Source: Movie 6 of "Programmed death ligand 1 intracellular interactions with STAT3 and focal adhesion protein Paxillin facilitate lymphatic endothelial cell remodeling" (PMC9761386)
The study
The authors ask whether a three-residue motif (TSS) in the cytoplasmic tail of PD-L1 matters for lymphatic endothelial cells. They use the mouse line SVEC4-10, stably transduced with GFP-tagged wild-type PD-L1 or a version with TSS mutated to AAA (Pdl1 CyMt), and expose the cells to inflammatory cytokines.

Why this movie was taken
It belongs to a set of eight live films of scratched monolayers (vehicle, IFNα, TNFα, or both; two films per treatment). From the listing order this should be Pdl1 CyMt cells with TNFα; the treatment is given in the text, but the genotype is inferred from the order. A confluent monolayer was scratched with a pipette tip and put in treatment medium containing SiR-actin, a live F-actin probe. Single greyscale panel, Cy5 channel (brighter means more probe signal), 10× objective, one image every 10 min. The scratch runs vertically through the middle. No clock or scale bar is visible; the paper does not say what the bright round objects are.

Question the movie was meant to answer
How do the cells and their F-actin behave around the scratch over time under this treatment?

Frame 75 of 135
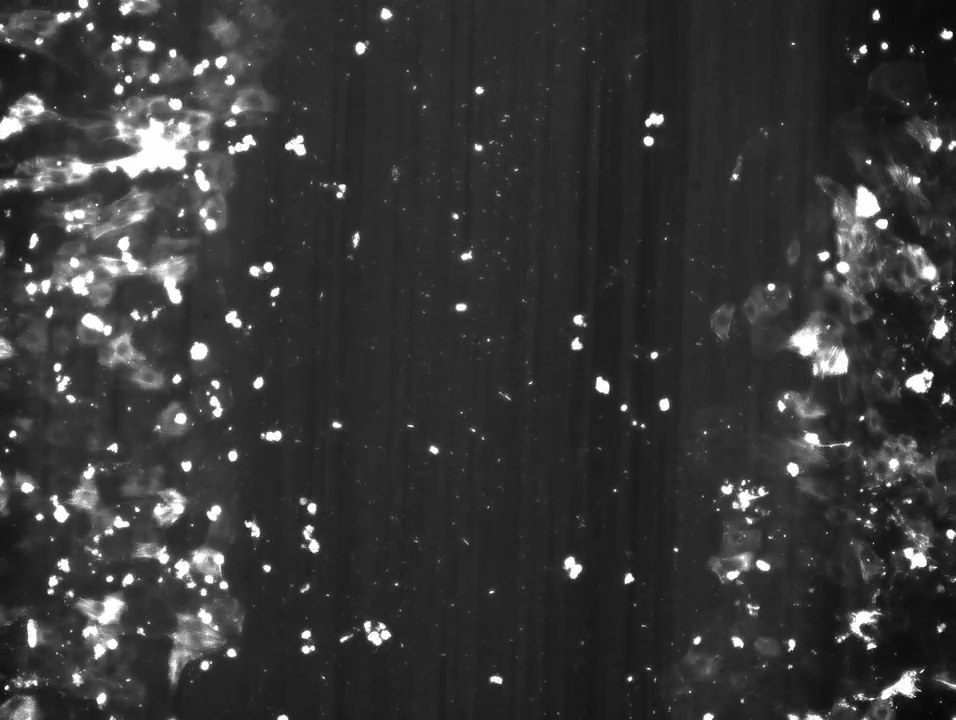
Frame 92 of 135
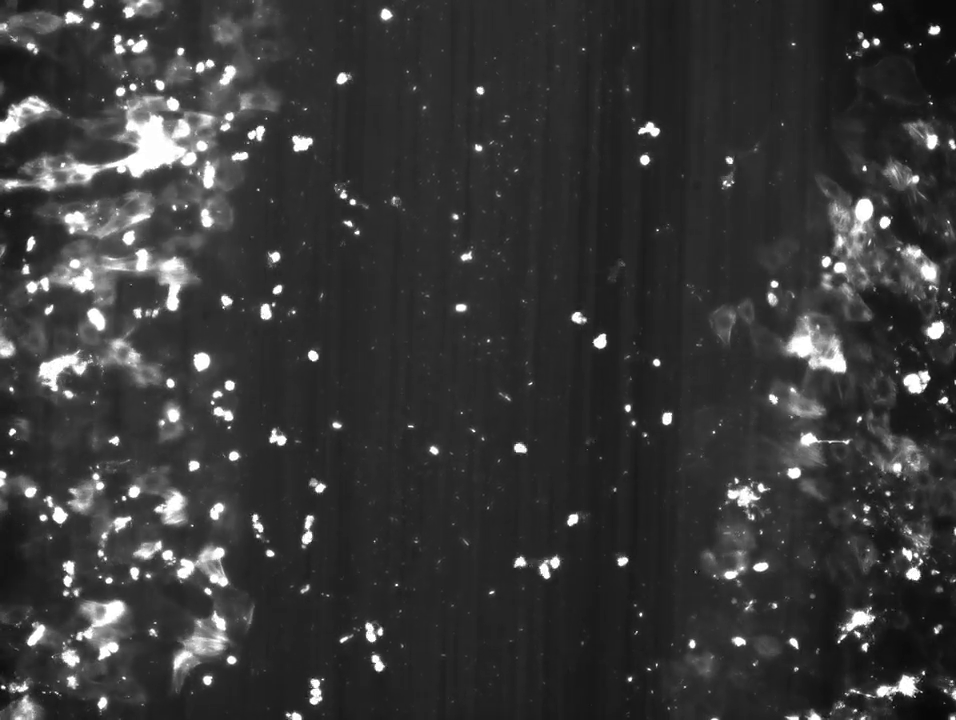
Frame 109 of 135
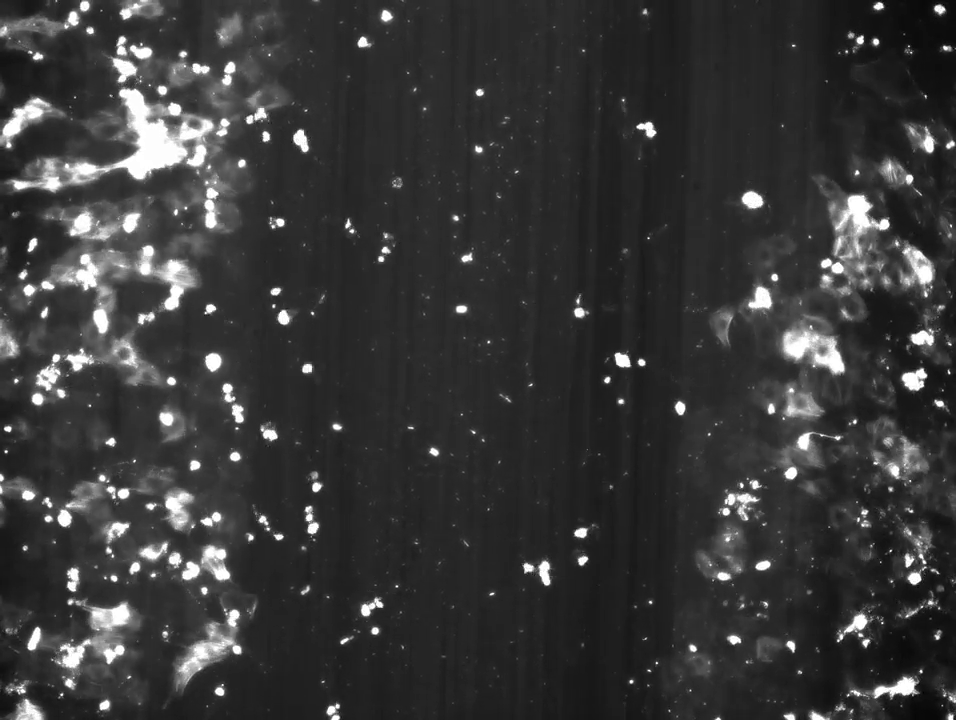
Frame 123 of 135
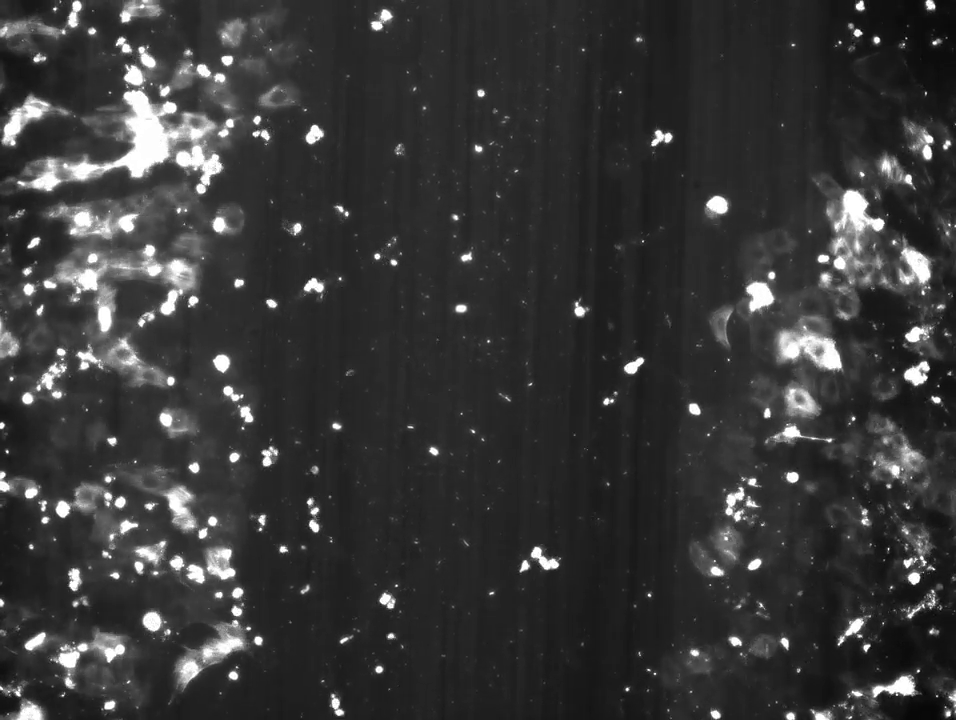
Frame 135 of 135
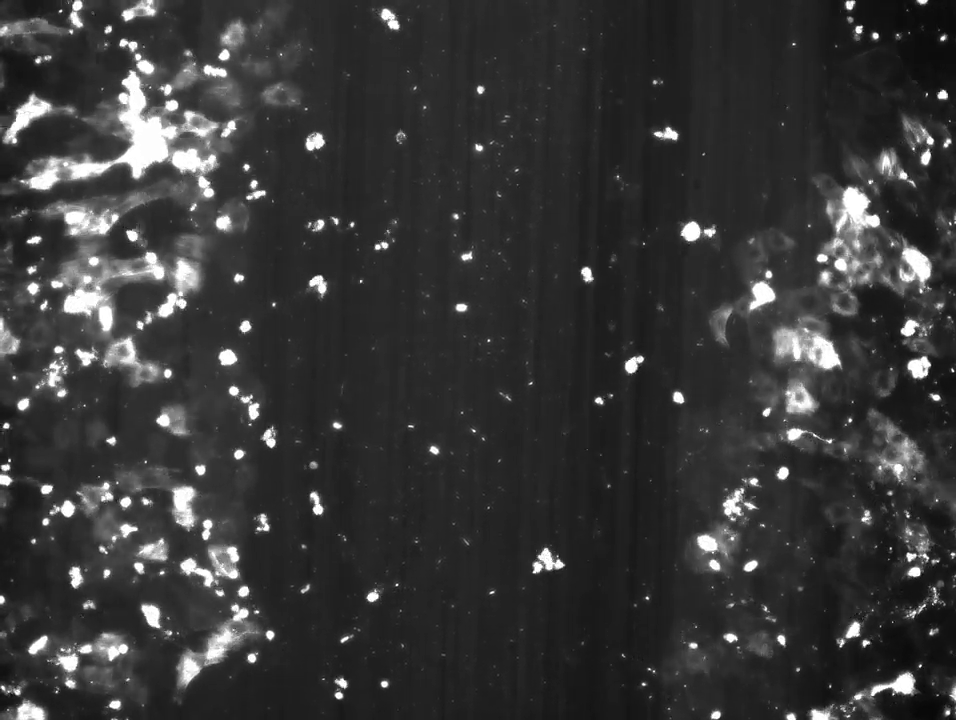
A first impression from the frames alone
A round body moves steadily out into the wound ahead of its sheet. Frames: an intensely labelled round body appears ahead of the upper right margin between the sampled frames 100 and 104. It then shifts toward the gap centre in nearly every sampled frame to the end, and looks larger and brighter than at first. Its path over about 4 h is roughly a tenth of the gap width, about what both sheets together achieve in 18 h. The nearest loose cluster on its gap side shifts slightly the opposite way over the same frames, so uniform drift of the medium does not explain it. Inference: it may be a detached but living cell moving in a rounded, weakly adherent mode, or a body towed by a thin, faintly labelled cell. A thin, dim cell lay close to this spot in earlier frames. The notes treat round bodies as passive, so a motile one would change how they are counted.

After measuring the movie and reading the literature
A collapsing cell brightens and creeps into wound
In one film, one cell lying ahead of the wound edge drew together into a very bright ball that first moved back toward its own sheet, then about a tenth of the gap's width into the wound; whether it was dying, alive or being towed cannot be told from this film.

What this film cannot tell comes first: there is no viability dye, membrane label or second focal plane, so whether the body is alive, dying or carried is untested. Everything below concerns one body in one of six films.

The body is real, but it is not new. For most of the film its place is held by a labelled spindle and a dim, thin cell with bright puncta, just ahead of the upper right margin. Between frames 98 and 103 this material draws into a compact ball. Its signal then rises from about 14,000 to 76,000 units in some two hours and levels off. A fixed window that includes the dim cell gains about four-fold, so packing of old label is not enough; more probe or more filamentous actin is needed. Saturation makes these lower bounds.

It does not move steadily outward. It first runs 34 px down and back toward its own sheet, with 0 of 7 steps gapward. It reverses near frame 108 and goes 71 px gapward and down, with 16 of 22 steps gapward and two late jerks. From frame 104 the net is 73 px in about 4.2 h. The stage is still and the neighbouring cluster moves the other way, so convection is unlikely.

A control added at the check strengthens one point and removes another. In frames 97-109 dim material lies on the side of the next movement in 11 of 11 frames, against a null near zero. The body, or a cell attached to it, was therefore probably pulling on the substrate then. For the later gapward run neither a leading nor a trailing lobe is robust, and I withdraw the trailing tail of my first draft. At the end a dim crescent and small pieces appear.

A margin cell here and a blob in movie 8 brighten for hours with under 10 px of travel, so brightening does not need migration. Many round bodies travel 40-64 px per segment in the main film and movies 2, 4 and 8. The first reader's warning that round bodies are not all passive holds, but this one is not unique. The full sequence was found in 0 of 5 other films.

I favour a contracted, attached and probably dying cell (40%). A living rounded cell (25%) and a body carried by a dim cell (25%) remain; the leading lobe fits both. The paper counts cells ahead of the edge and apoptosis, not this event; its supplementary images could not be opened. Rounded, motile endothelial cells are already published under protease inhibitors. What is left is one unexplained example.

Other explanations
1. Bright body carried or being engulfed by a dim spread cell (the first reader's 'towed'): about 25%. For: a dim cell with puncta touches the spindle at f92-99 just before travel; the leading dim lobe fits a carrier. Against: signal grows several-fold beyond the local label; no spread cell is visible around it after about f110.
2. Living cell in a rounded, weakly adherent mode: about 25%. For: leading lobe in 11 of 11 frames, sustained displacement independent of neighbours. Against: no robust leading lobe in the gapward phase, late jerks, crescent and fragments; 10-min frames at 10x cannot resolve cyclic blebs.
3. Passive drift or convection: about 5%. Against: stage and specks still, neighbour moves oppositely, lobe leads motion. The f129-132 jerk may be partial detachment.
4. Mitotic rounding: about 3%. Against: round for over 5 h without division.
5. Display or frame artefact: about 2%. Duplicates affect only timing; saturation exaggerates size, not the path.

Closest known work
Nearest for the first reader's idea: PMC5883600 (opened, passages): human endothelial cells become round with cortical actin and migrate in an amoeboid style under protease inhibitors. Same: rounded endothelial cells that move. Differs: induced, whole population, mainly Matrigel, no cytokine, no dye gain or fragmentation.
PMC9761386 (source; opened): same cells, single cells ahead of the edge and apoptosis counts; not collapse followed by travel.
PMC12784968 (opened, passages): KRAS-mutant endothelial spheroids shed rounded blebbing cells, called amoeboid-like; oncogene and 3D.
PMC5712531 (opened, passages): review stating that endothelial cells can act as non-professional phagocytes; supports the cargo rival as a kind, no towing shown in the passages read.
PMC7339229 (abstract only): drug-induced endothelial blebbing through Rho/ROCK.
What is left as new: one unperturbed-by-inhibitor example, on flat plastic under TNFa, of contraction and probe gain followed by hours of displacement. Not a new class.

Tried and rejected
Stage drift: rejected. Newly settled body: rejected. Steady outward migration: rejected. Condensation of existing label alone: insufficient. 'Dim tail trails the gapward run' (claimed in my first draft): withdrawn, it depends on the background chosen. Uniqueness as a mover: rejected. Other automated brightening hits inspected: movie 4 (816,32) is margin, movie 4 (302,717) was a visually different body near the frame edge; remaining hits in movies 2, 4 and 8 were small or nearly static and were not inspected by eye. The search recovered the target (8.4x) and the margin collapse (4.2x), but it needs unbroken tracks, so 0 of 5 is a weak negative in crowded regions.

